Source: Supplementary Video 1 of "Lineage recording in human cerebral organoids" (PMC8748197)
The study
The authors develop ways to trace cell lineages in brain (cerebral) organoids grown from human induced pluripotent stem cells (iPSCs), using genetic barcodes and scars read by sequencing and, separately, long-term live light-sheet microscopy.

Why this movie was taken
It is part of the live-imaging description of early organoid development, during the neuroectoderm-to-neuroepithelium stage. The organoid was made with about 5% iPSCs expressing FUS-mEGFP, which labels nuclei (green); the other cells are not visible in this channel. No perturbation is described. The embryoid body was embedded in Matrigel in neural-induction medium and imaged on an inverted light-sheet microscope. Single panel; it appears to be an x–y view, but whether it is one plane or a projection is not stated. The printed clock runs from 00:00 to 100:00 (hours:minutes). Acquisition was every 30 min; this file has 21 frames, so about 5 h apart if evenly spaced. The scale bar is probably 100 µm (as in the matching figure; field of view about 700 µm).

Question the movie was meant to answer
How do the overall size and shape of the organoid, and the arrangement of its labelled nuclei, behave over about four days?

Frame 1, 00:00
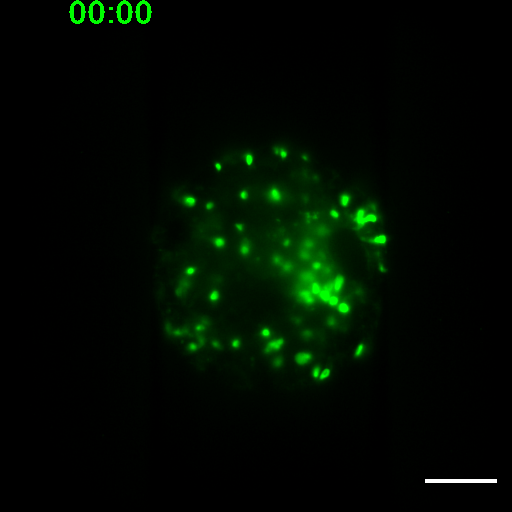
This organoid is a ball of human pluripotent-derived cells turning into neuroectoderm. In neural-induction medium the cells commit to neural fate. Matrigel supplies laminin-rich matrix, which in other organoid work helps them polarise, with basal sides outward and apical sides facing fluid-filled lumens. The resulting pseudostratified neuroepithelium normally expands by division, its nuclei shuttling between apical and basal surfaces. FUS, an RNA-binding protein concentrated in the nucleus, carries mEGFP in only about 5% of cells, so individual nuclei stand out among unseen neighbours. The movie asks how tissue growth, lumen shape and nuclear arrangement change together over four days.

At the start the organoid is compact and nearly round, roughly 320–340 µm across if the bar is 100 µm. Labelled nuclei are scattered through it, with one crowded group that could be a local clone or chance mixing. Epithelial order already seems present in places: near one edge, elongated nuclei and a tapering cell point inward from the rim toward an oval, signal-free space, with the crowded group on its inner side. That space is probably a lumen bounded by a polarised wall, although unlabelled cells would look equally dark. Rounder nuclei elsewhere may be less ordered, or simply viewed end-on.

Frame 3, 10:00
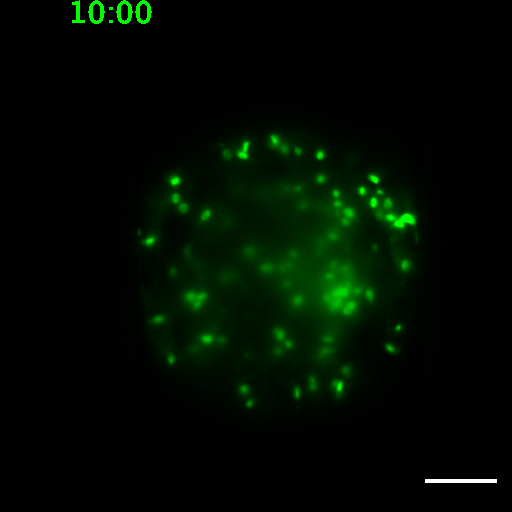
The organoid is growing outward almost evenly. Its diameter rises from about 330 to 385 µm in ten hours and it stays nearly round, with more of the gain in the first five hours. If it is roughly spherical, its volume rose by about half. Cell division probably contributes, but fluid entering lumens could add volume faster than division alone.

Many of the sharpest labelled nuclei now lie near the rim, while deeper ones look blurred, partly because light scatters in thicker tissue. The rim fits an outer epithelial wall, though this cannot show that cells moved there. Small pairs and trios of labelled nuclei could be recent sisters, but frames five hours apart do not allow them to be traced.

The crowded group stays together as the tissue expands, so local mixing seems limited. At five hours a row of rim nuclei still borders the putative lumen; by ten hours its outline is less distinct and a faint nucleus appears within the dark area, so unlabelled tissue or a shifted view remains possible.

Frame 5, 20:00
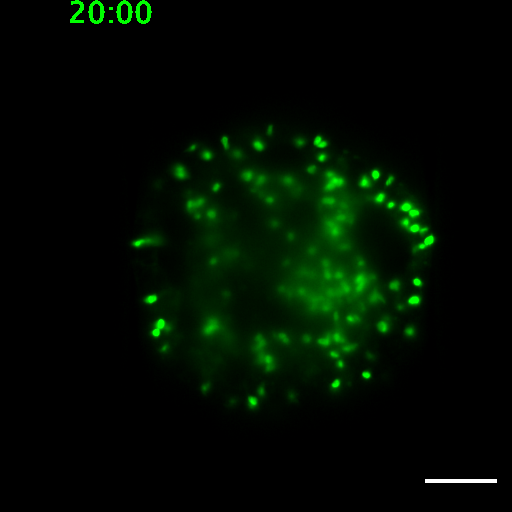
Growth slows while the interior becomes more clearly organised. The organoid widens from about 390 to 415 µm by 15 hours, then barely changes by 20 hours, so the early swelling is not sustained. At 15 hours labelled nuclei form a rim row and a second, deeper ring some 50 µm inside. This could mean an outer epithelium around an inner cell mass, or nuclei at different depths of a thick wall.

By 20 hours a sharp signal-free pocket, roughly 80 by 110 µm, lies between the rim nuclei and crowded inner nuclei, strengthening the lumen reading there. On the opposite side, a cell sends a tapering process about 40 µm inward from the rim, as a radial neuroepithelial cell would; the dark zone it crosses therefore probably contains unlabelled tissue.

The crowded group loosens into a broad band, weakening my earlier inference of limited mixing. Division, rearrangement or a shifted view could contribute.

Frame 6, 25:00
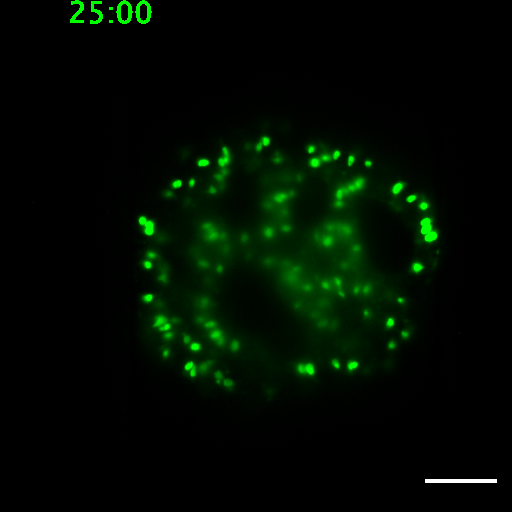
The organoid stops widening and its interior divides into several compartments. It is still about 415 µm across, but the labelled rim is some 10% shorter in the other direction, giving a slightly flattened outline. That could be real reshaping, or a small rotation or shift in the optical section.

The lumen-like pocket beside the rim persists, which makes a passing gap in labelling less likely. A dim region deeper in the tissue is now a larger signal-free space, roughly 95 by 120 µm, and two smaller ones sit near another part of the rim. The crowded group has thinned further into bands of nuclei between these spaces. In other neural organoids, separate polarised cell groups open and enlarge their own lumens by fluid secretion, and the same is probably happening here, though unlabelled cells could still fill some spaces.

Beside the new space, nuclei occupy both the rim and a second row about 80 µm inward, consistent with a thick pseudostratified wall.

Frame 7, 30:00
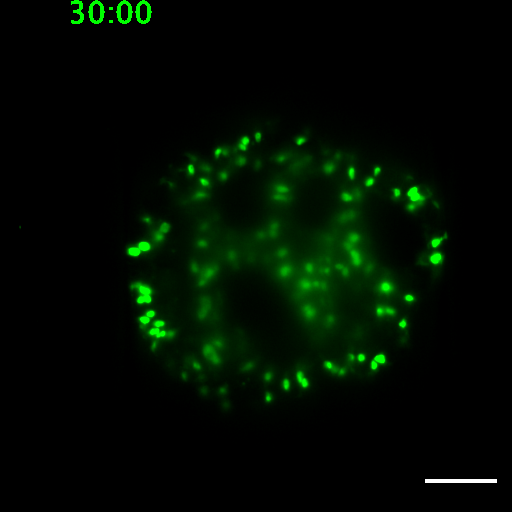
The organoid resumes growing while its internal compartments hold and become better defined. Its labelled rim widens from about 415 to 440 µm and gains a little more in the shorter direction, so the pause between 15 and 25 hours was temporary. Fluid accumulation and division could both contribute.

The deep space and the lateral pocket persist, and the two smaller spaces now have clearer borders, each roughly 60–75 µm across. Persistence across five hours favours real lumens, though a slightly different optical section could sharpen them. Between the two smaller ones, a septum only about 35 µm thick carries two flattened, parallel nuclei. These could be recent sisters or simply aligned neighbours in a shared wall.

Beside the deep space, labelled nuclei still form a rim group and an inner row, with few between. That weakens my single thick-wall reading, because a pseudostratified wall should hold nuclei at intermediate depths; another lumen or unlabelled cells could separate them.

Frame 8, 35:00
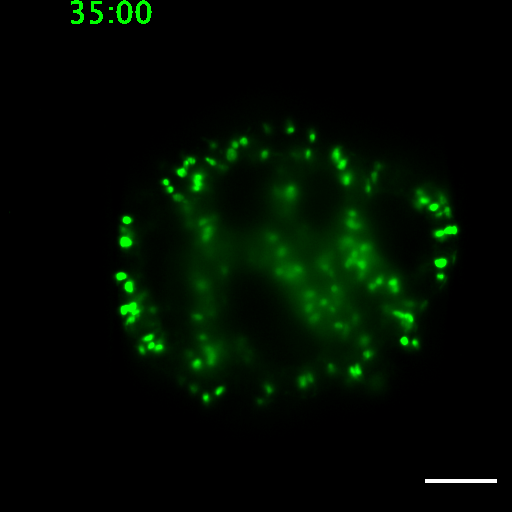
The organoid keeps growing, mostly along its long axis, and the outer tissue beside the deep space now looks like the wall of a separate lumen. The labelled rim widens from about 445 to 475 µm but gains only 10–15 µm in the shorter direction. On that side, rim nuclei move outward while the inner row stays put, and the gap between them becomes a long, nearly signal-free space roughly 70 µm wide. That argues against my earlier reading of one thick pseudostratified wall there. Fluid secretion into a sealed cavity would probably push a thin outer wall out this way, although sparse labelling could exaggerate the emptiness.

The opposite pocket, deep space and two smaller spaces all persist, separated by bands of nuclei. Where compartments meet, short lines of nuclei run inward from the rim, and the outline dips slightly. Each lumen may be bulging its own wall, with shared septa restraining the tissue between. The septum's paired nuclei are no longer distinct, so their relationship stays unresolved.

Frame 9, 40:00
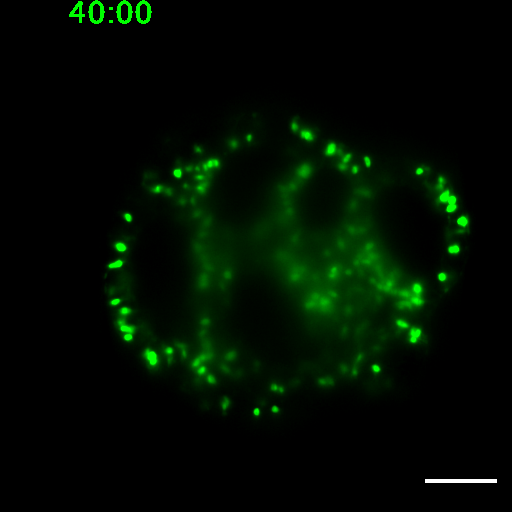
The organoid is now inflating in both directions, as a cluster of cyst-like compartments rather than a single ball. Its labelled rim widens from about 475 to 500 µm and gains some 20 µm across the shorter axis, so the mainly lengthwise growth of the last interval did not continue. The wall beside the lateral pocket bulges outward by about 15 µm, and the dip in the outline beside this lobe becomes clearer.

The shared walls are also easier to see. A nearly continuous file of nuclei now runs from rim to rim beside the long outer space, and two bands flank the small space next to the lateral pocket. This strengthens the case for separate lumens, probably expanded by secreted fluid, although a slightly different section could also align these nuclei.

Nuclei crowd where septa meet the rim, while the outer walls between are sparsely labelled. Some rim nuclei still point inward, suggesting cells there remain columnar rather than stretched flat.

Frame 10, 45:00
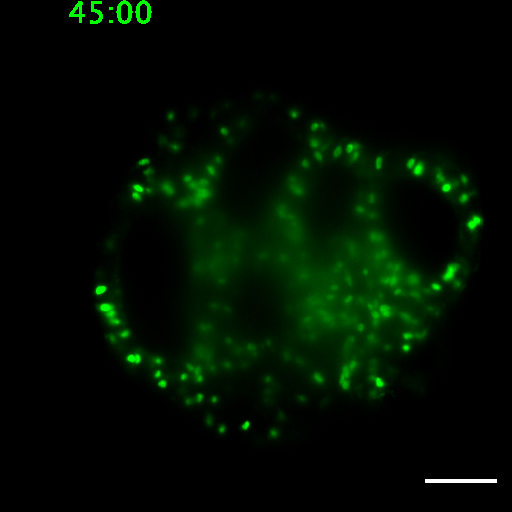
The organoid makes its largest gain so far, and now grows fastest across its short axis. The labelled rim spans about 535 µm by 475 µm, up from 500 by 415, so the section's area rises by more than a fifth in five hours. That probably outpaces division alone and favours fluid inflating the lumens, although a shifted section could add to it.

The lateral lumen now looks most convincing. Its dark interior has a smooth oval border inside a faintly glowing wall about 35 µm thick, where labelled nuclei lie at staggered depths, as in pseudostratified epithelium. Where its septum meets the rim, an upright nucleus stays near the notch while neighbouring walls bulge, consistent with the septum tethering the surface.

The deep space shrinks as scattered nuclei appear between it and the rim, and the continuous file beside the long outer space blurs. Tissue may be filling in, but a change in section plane is equally plausible, so neither landmark is as secure as I implied.

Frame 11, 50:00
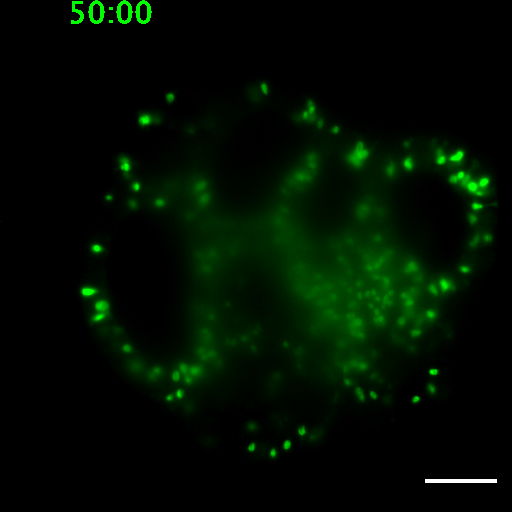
The organoid keeps inflating, now more evenly: its labelled rim spans about 570 by 520 µm, so the section's area grows by roughly 16%, somewhat less than in the last interval. The long outer lumen widens from about 95 to 115 µm because its outer wall moves outward while its inner border stays put, as expected if fluid pressure stretches the free wall. On the sides away from the lateral lumen, thin arcs of rim nuclei now stand clear of the inner tissue. New cavities may be opening beneath them, which weakens my idea that tissue was filling in there, though the section may have shifted.

The lateral lumen moves outward without clearly enlarging. In its wall, nuclei crowd at staggered depths, and one cell sends a thin process outward, probably to the basal surface, supporting pseudostratification.

In the crowded core, many labelled bodies look smaller than rim nuclei, possibly condensed, dying cells, but scatter and depth prevent certainty.

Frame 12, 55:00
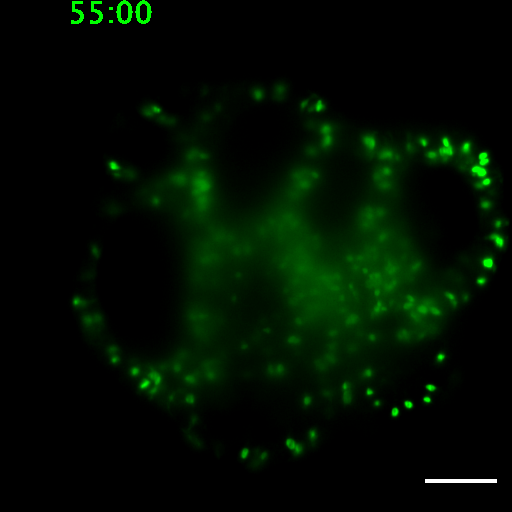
The organoid keeps inflating but more slowly: its labelled rim spans about 600 by 530 µm, so the section's area grows by roughly 8%, half the previous gain. The lateral lumen, which had only moved outward, now enlarges modestly, gaining some 10 µm in length and 15 µm in width. Its far wall goes from about 50 to 40 µm thick while the rim nuclei there become more spaced and nearly single-file, as if that wall were thinning under fluid pressure, whereas nearer the septum they remain several deep. The septum itself is clearer, with a file of nuclei running inward from the rim.

The long outer lumen widens by only about 10 µm. Its free wall still moves outward while its inner border hardly shifts, so the same one-sided expansion continues at a lower rate. Below the lateral lumen, an arc of rim nuclei grows from three to five, beyond a dark gap of some 50 µm. This supports a new cavity there; division or a shifted section could add nuclei.

Fewer small core bodies are distinct, leaving my cell-death suggestion unsupported.

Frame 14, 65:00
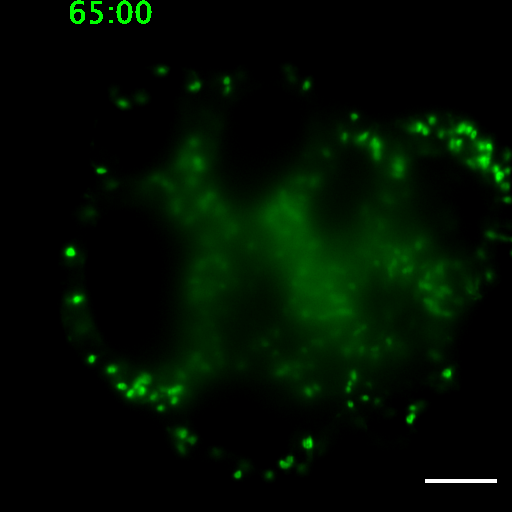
The organoid keeps enlarging by inflating cavities around a comparatively stationary core. The labelled rim's short axis grows steadily from about 525 to 570 µm, while the lateral lobe now runs out of the field, so total width is only a minimum.

The long outer lumen widens from about 115 to 135 µm as its free wall moves outward. Fewer nuclei are bright in that wall, yet its faint glow still spans about 40 µm, so the wall has not visibly thinned. Opposite the upper lumens, a broad dark space now separates the core from a rim arc, strengthening the case for a newer cavity there.

The crowded core loses distinct nuclei below the lateral lumen, and a dim patch begins to open among them, perhaps another cavity coming into view. Faint haze also spreads into the inner part of the lateral lumen, so the section may be meeting that lobe at a new depth. Nuclei near its notch lie two or three deep, and on the far side a labelled cell sends a process at least 30 µm outward. That wall therefore remains columnar at least locally, and my thinning interpretation was too general.

The neighbouring septum loses distinct nuclei, though scatter prevents calling it lumen fusion. The five-nucleus arc falls to about three, so its earlier gain is not evidence of division.

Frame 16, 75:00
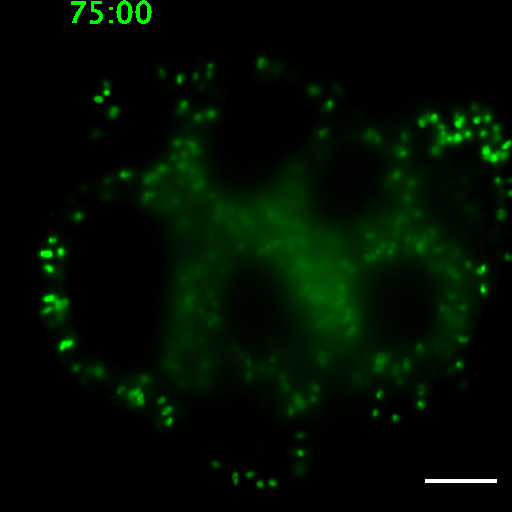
The organoid now shows many walled chambers, with slower overall expansion: its measurable short axis grows only from about 570 to 595 µm. Below the lateral lumen, the dim patch darkens step by step into a sharply bounded, round space roughly 100 µm across. Labelled nuclei border much of it, including the dense group on its outer side, so this is probably a fluid-filled lumen whose surrounding cells have organised as epithelium.

Two other changes suggest that the section now cuts the organoid at a different depth. The deep central space, dim since about 45:00, is sharply dark again in almost the same place, so tissue had probably not filled it. The lateral lumen, black at 55:00, becomes veiled by faint, blurred nuclei although its lobe does not shrink, as expected if the section now grazes its wall. The new chamber may therefore have been brought into view as much as formed.

The septum beside the lateral lobe carries a clear file of nuclei from the rim to a junction above the new space, so its earlier fading was not fusion. A similar file separates the two upper cavities.

The long outer lumen moves outward and widens by only about 10 µm. Its free wall roughly doubles its labelled nuclei, some elongated across the wall and staggered in depth, while its thickness holds. Dividing columnar cells may be maintaining that wall, though nuclei could also have entered the section.

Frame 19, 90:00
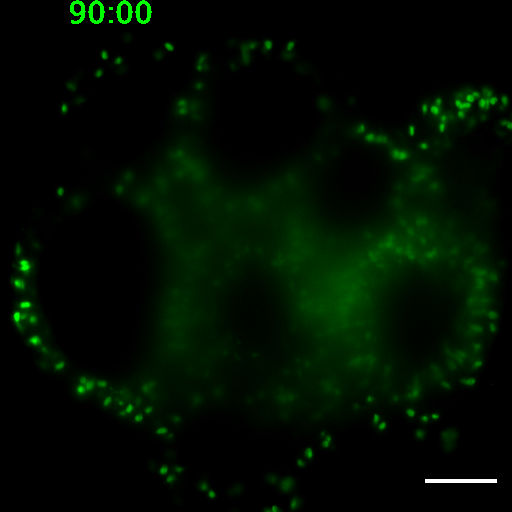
The organoid keeps inflating some of its lumens, and their walls increasingly look like proliferative neuroepithelium rather than stretched sheets. The measurable axis grows from about 595 to at least 660 µm, so the slowdown I described was temporary. The long outer lumen widens from roughly 140 to 165 µm, its free wall moving out faster than its inner border, yet that wall keeps its thickness, with staggered nuclei. The larger upper lumen also widens, from about 130 to 150 µm. Around 85 hours some lumen-side nuclei in the long lumen's wall are large, round and diffuse, and by 90 hours compact ones predominate. These could be cells dividing at the apical surface, where FUS-mEGFP would disperse as the nuclear envelope opens: in a companion movie from this study a marked cell at the inner side of a wall swells, turns diffuse and becomes two bodies within about an hour. Defocused nuclei would look similar, so this remains a guess.

The chamber below the lateral lobe does not clearly enlarge; it stays about 105 µm across, lengthens slightly and shifts outward. Elongated nuclei now cross its outer wall, many pointing toward the lumen, which strongly supports pseudostratification. The lateral lobe, by contrast, shows blurred tissue where its lumen was, probably because the section grazes its wall.

Free walls bulge while septa hold the notches, so the outline becomes more lobed. The core blurs, probably through light scatter.

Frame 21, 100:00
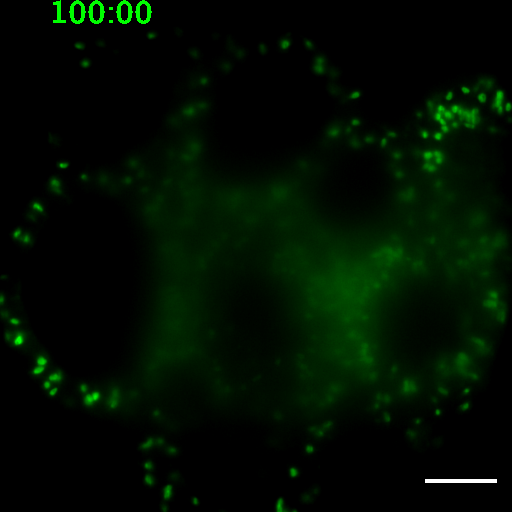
The organoid ends the movie as a cluster of fluid-filled lobes still pushing outward from a shared core. The lower lobe shows this best: at 90 hours rim nuclei nearly close its far end, but by 95 its two side walls run out of the field. By 100 hours the free wall of the long outer lumen reaches the edge as well, so total size is only a minimum.

The long outer lumen shifts outward and widens modestly, by perhaps 10 µm. Where its free wall is still in view, nuclei lie one to two deep in a wall of unchanged thickness, so cells have probably been added as its area grew. A file of nuclei still marks the septum above it, and a notch separates it from the lower lobe, consistent with septa tethering the surface while fluid inflates the free walls.

The chamber below the lateral lobe does not enlarge, and its once radial nuclei blur, probably through depth. The lateral lobe shows no clear lumen in this section, only faint tissue beneath nuclei that remain densely packed near its notch, so its cavity can no longer be judged.

Wall nuclei elsewhere stay mostly compact. That neither supports nor excludes apical mitoses, because frames five hours apart would miss most divisions.

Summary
The organoid turns from a compact ball into a cluster of fluid-filled neuroepithelial lobes. Cells probably polarise around several separate cavities and secrete fluid into them, while division supplies the expanding walls. At 00:00 it is about 320–340 µm across, with scattered labelled nuclei and one possible lumen. It swells almost evenly to about 415 µm by 15:00, then pauses. By 25:00 sharp nuclei line the rim and several signal-free compartments have appeared.

Growth resumes by 30:00 and surges at 40:00–50:00, when the section's area rises by about a fifth in each five hours. Tracked clones in the study's companion movies double about every 19 h (if frames are half-hourly), which alone would add some 20% to volume in five hours; that much area gain implies about 35% if growth is even, so fluid probably contributes. From 50:00 the cavities inflate around a blurred core that stays largely in place. A round chamber darkens gradually below the lateral lobe from 60:00 to 75:00, while the lateral lumen becomes veiled by tissue, so the section probably shifted in depth. At 90:00–100:00 outer walls still bulge between notches where septa meet the rim. Lumens, polarity and division are inferred, since unlabelled cells are invisible.

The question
Partly answered. Size is clear until about 60:00: the rim grows from about 330 µm to 535 by 475 µm at 45:00 and 600 by 530 µm at 55:00. By 65:00 the lateral lobe leaves the field, so later totals are minima; the measurable axis reaches at least 660 µm at 90:00. Shape is clear: nearly round at 00:00, compartmented at 25:00, lobed at 45:00 and strongly lobed at 100:00.

Labelled nuclei shift from scattered to rim walls, septa and a blurred core (25:00–100:00). Whether individual nuclei moved, divided or entered the section cannot be resolved from 5 h sampling, sparse labelling, scatter and one view.

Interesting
1. Walls need not thin as lumens inflate. The long outer lumen widens from under 100 µm (45:00) to about 165–170 µm (90:00–100:00), yet its wall stays roughly 40 µm thick at most times from 50:00 on, and nuclei lie staggered in it. Division may match stretching. Moderately sure; section shifts change how many nuclei are seen. Test with a membrane reporter, volumetric tracking, EdU and phospho-histone H3.

2. Septa seem to hold the surface in while free walls bulge, and no lumens visibly fuse (45:00, 65:00, 100:00). In other Matrigel-grown brain organoids lumen number rises, then falls through fusion (PMC12390842), so fusion outside this section remains possible. Fairly sure of the association, unsure of the tethering. Test by laser-cutting a septum or puncturing one lumen, and by staining ZO-1 and laminin to establish which way the cells face.

3. Labelled nuclei become patchy: the lateral lobe's wall near its notch is crowded at 65:00 and 100:00, while upper walls stay sparse. In a companion movie that appears to show four tracked clones, three nearby ones intermix in one cluster and the fourth stays apart, so an uneven start plus local growth could explain it. Unsure for this wall. Test by tracking the 30 min volumes, with multicolour clonal labels and an all-nuclei stain.

